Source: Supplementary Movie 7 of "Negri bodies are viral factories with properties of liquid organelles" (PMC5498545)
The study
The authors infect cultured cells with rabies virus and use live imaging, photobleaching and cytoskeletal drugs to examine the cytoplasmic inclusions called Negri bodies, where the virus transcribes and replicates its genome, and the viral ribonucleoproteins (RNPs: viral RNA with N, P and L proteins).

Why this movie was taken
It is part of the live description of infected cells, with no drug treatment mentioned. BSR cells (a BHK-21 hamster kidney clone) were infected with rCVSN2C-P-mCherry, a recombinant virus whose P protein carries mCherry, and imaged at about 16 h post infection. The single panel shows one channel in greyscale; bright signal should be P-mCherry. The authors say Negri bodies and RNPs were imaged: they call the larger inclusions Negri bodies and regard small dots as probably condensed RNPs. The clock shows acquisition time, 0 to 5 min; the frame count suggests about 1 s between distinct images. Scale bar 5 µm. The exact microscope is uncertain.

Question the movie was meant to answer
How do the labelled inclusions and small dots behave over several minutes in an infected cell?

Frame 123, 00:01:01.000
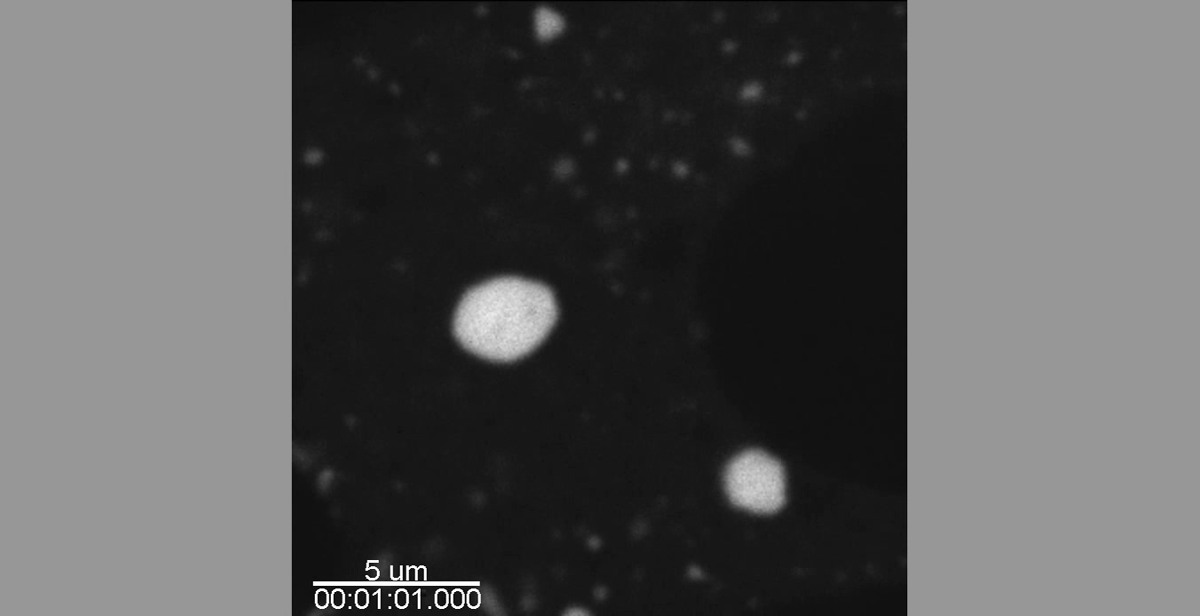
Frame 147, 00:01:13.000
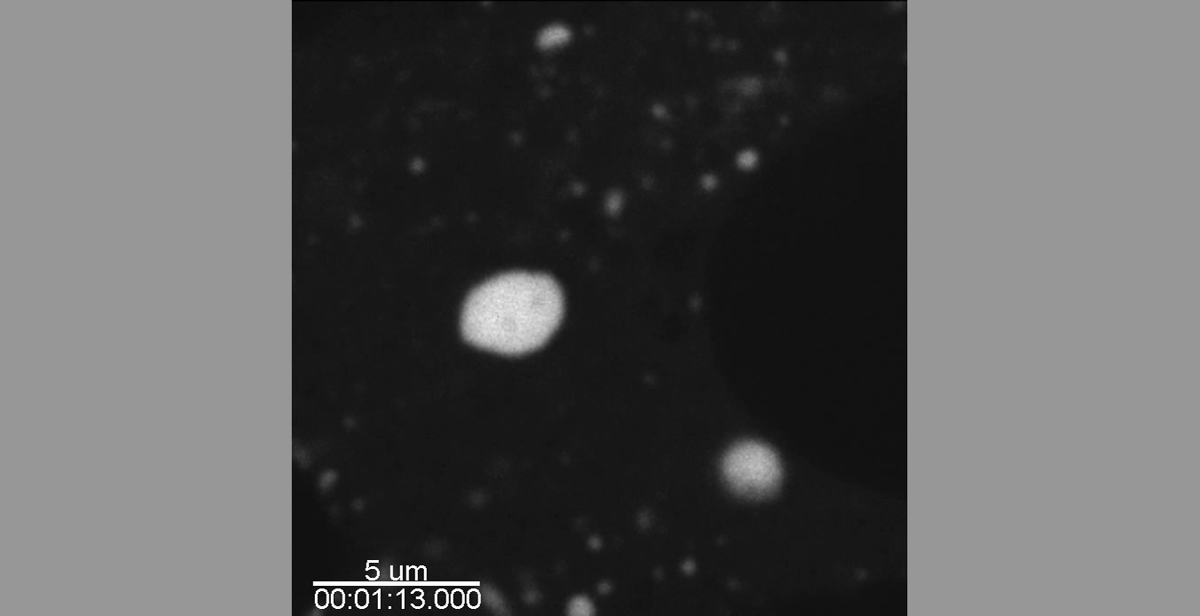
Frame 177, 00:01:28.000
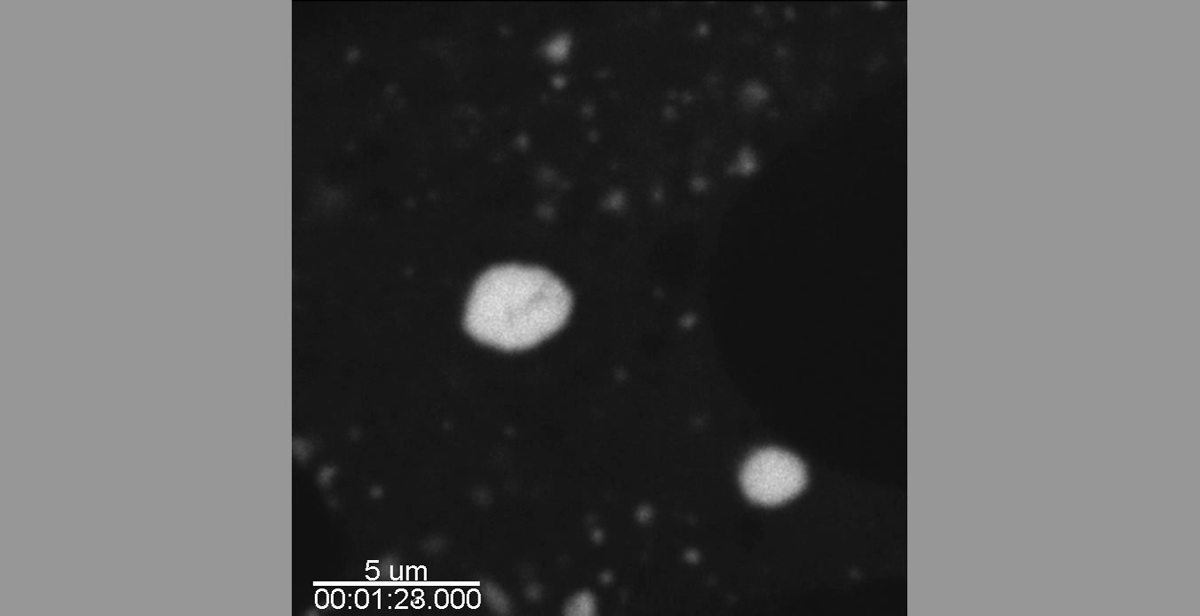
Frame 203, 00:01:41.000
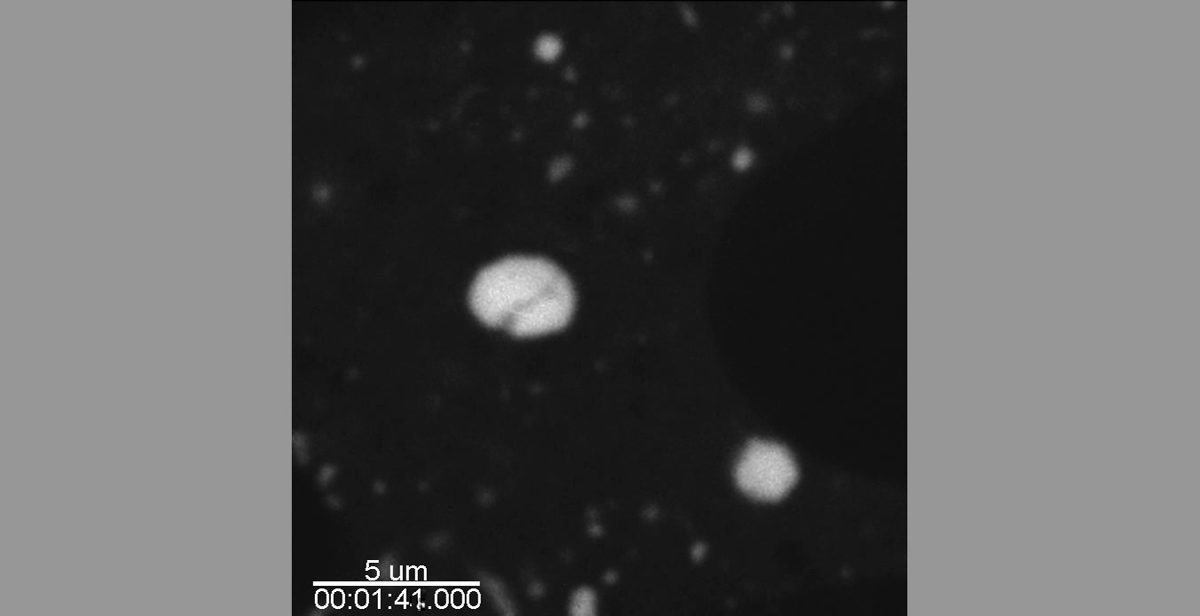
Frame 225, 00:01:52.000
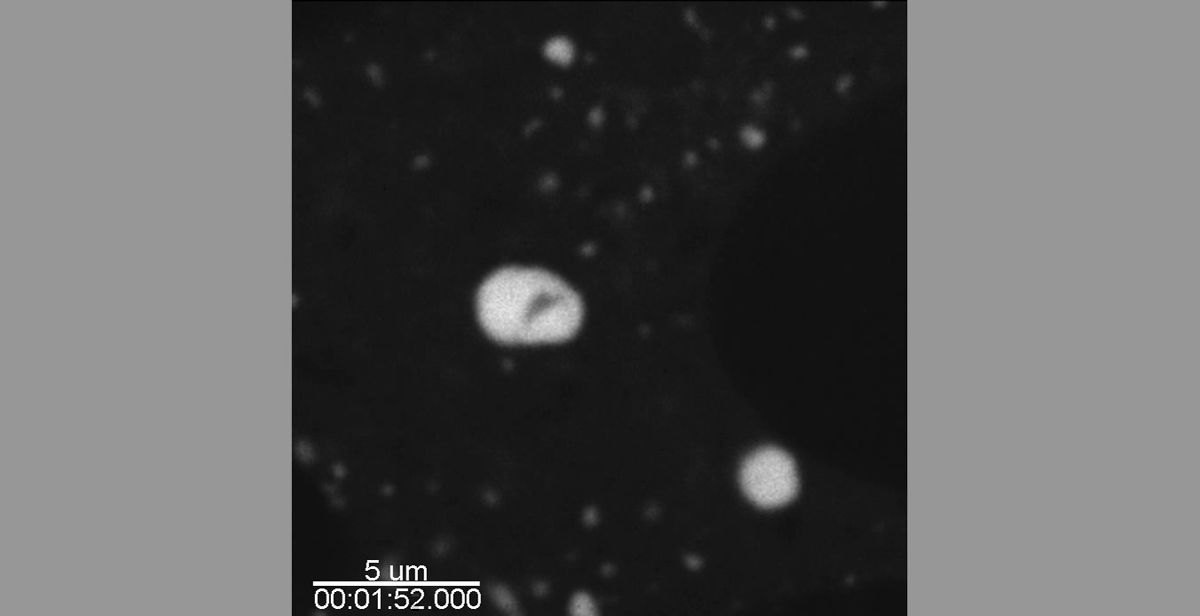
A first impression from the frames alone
A P-containing rod grows out of the large Negri body, detaches and moves away. Image by image (89, 90 and 91 s), a stub becomes an attached rod about 1.3 µm long, then a separate rod about 0.9 µm long lying 1.4 to 2.2 µm from the edge. The successive stages make a chance overlap unlikely. Established: rabies RNPs are reported to leave Negri bodies and travel on microtubules (PMC9767369). Inference: this is one RNP, or a few, leaving the factory. The cargo leaves as an elongated thread, not as a budding sphere, which suggests that it is drawn out lengthwise or has limited miscibility with the condensate. P-mCherry alone does not show that RNA is present.

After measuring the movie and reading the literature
Rabies factory ejects a short thread
A bright viral inclusion in a rabies-infected cell puts out a micrometre-long thread that comes free within about two seconds, which is the ejection this movie was published to show; one similar thread leaves an inclusion in the authors' own movie of a nocodazole-treated cell.

First, what could not be tested or went against the finding. There are no z data, no RNA or N label, and the exposure time was not found. The rod cannot be followed after 91 s. My motion-blur test was inconclusive. At the smaller inclusion in the same movie, a thread beside one edge at 54 s is followed at 55 s by a thread on the opposite side, so a thread can perhaps pass over or under an inclusion and look like a release.

Negri bodies are liquid droplets in which rabies virus copies its genome. In this one the reported event is present: nothing at 85-88 s, a stub to 0.92 µm at 89 s, a continuous projection to 1.28 µm at 90 s, and a separate streak 1.31-2.05 µm out at 91 s. A stricter line detector finds it as the strongest of 2 events on the large body, and 2 more on the small body, in 301 images. It finds none in 585 scored images of inclusions made from N and P, with or without M. Only 1 of these 4 events shows all three stages.

Similar threads occur in 2 of 3 other infected-cell movies opened. Movie 6 has a rod at frame 25 and a dot at frame 26. Movie 9, with nocodazole, has one thread that separates and arrives at a neighbouring inclusion. None was recognised in Movie 8, on one body at low resolution, and the detector is unreliable in these blurred movies.

The first reader's interpretation is partly supported. Release of P-containing material is the simplest reading of the target event. That it is RNP is inferred, by the authors as well. One nocodazole event suggests that a microtubule pull is not required for the elongated form; it does not show what drives release. Limited miscibility remains possible, and was proposed in the source as reduced solubility; PMC9767369 reports nucleocapsids excluded from P condensates.

The source paper already has the result. Movie 7 is titled 'RNPs are ejected from NBs'; Fig. 5a shows a rod and then a dot, Fig. 5b a thread under nocodazole, and the Fig. 7 model draws RNPs as short rods leaving the body. The text says punctate, and I found no measurement of the thread in the passages read. What is left is that small detail and one possible transfer between bodies. A paper on filamentous RSV RNPs could not be opened, so even the thread form is not claimed as new. Test: label N or genome with P, image in 3D at 10 Hz or faster, and count releases with and without nocodazole.

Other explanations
(1) A thread from another plane or outside passes over or under the body, about 15%. Against it here: nothing approaches at 85-88 s. For it: at the small body a thread lies outside the lower left at 53 s, beside the edge at 54 s, and at 55 s another appears on the opposite side, which could be a crossing; so that event is not safe evidence of release. (2) Motion blur of a round dot, about 20% for the shape: at 90 s the signal still runs from the edge although the tip was at 0.92 µm at 89 s. Linked spots at 1-2 µm/s are no longer than slow ones (0.43 against 0.42 µm, n = 51), but their long axes lie near random to the motion (0.70; random 0.64), so mislinking is likely and the test is inconclusive. Exposure time not found. (3) Motor-drawn tubule in untreated cells, about 20%. (4) Membrane tubule carrying P-mCherry, about 10%. (5) Focus, outline or display artefact, below 3%: such changes fooled the first detector in Movie 11 but give 0 events with the line detector.

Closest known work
PMC5498545, opened by passage: the same movie and event; it calls the products punctate. What is left as new is a measured length and time course, and one apparent transfer between bodies in Movie 9. PMC9767369, opened by passage: restates ejection and microtubule transport; purified nucleocapsids are excluded from P condensates, related there to ejection, so 'limited miscibility' is not new. PMC9262236, opened by passage: RSV RNPs on microtubules; no release thread in those passages. PMC1920244 (filamentous RSV RNPs), could not be opened; may bear on the thread form. PMC7326962 and PMC10939199: listing only, not opened.

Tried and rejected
First ring detector: counted passing dots and gave 25 false events in Movie 11; it lost the droplet in a check and crashed in a check. Replaced by the line detector, which finds the visible rod as its largest event on the large body and 0 in the controls; those controls have single smaller droplets, almost no surrounding spots and 16 unscored images in Movie 12. In the epifluorescence movies it is not usable as a count: at 0.03 it gives 25 events in Movie 6 (the largest is the rod at frame 25), and 20 and 62 on two bodies in Movie 8, where halo and persistent neighbouring dots trigger it. Image-by-image viewing of one Movie 8 body showed no recognisable thread, only dots, at low resolution. Nocodazole events were not counted systematically. Following the rod after 91 s failed. Motion-blur calibration was inconclusive. Long-lived bent threads elsewhere in the cell show that elongated P-mCherry shapes occur without release; not measured.

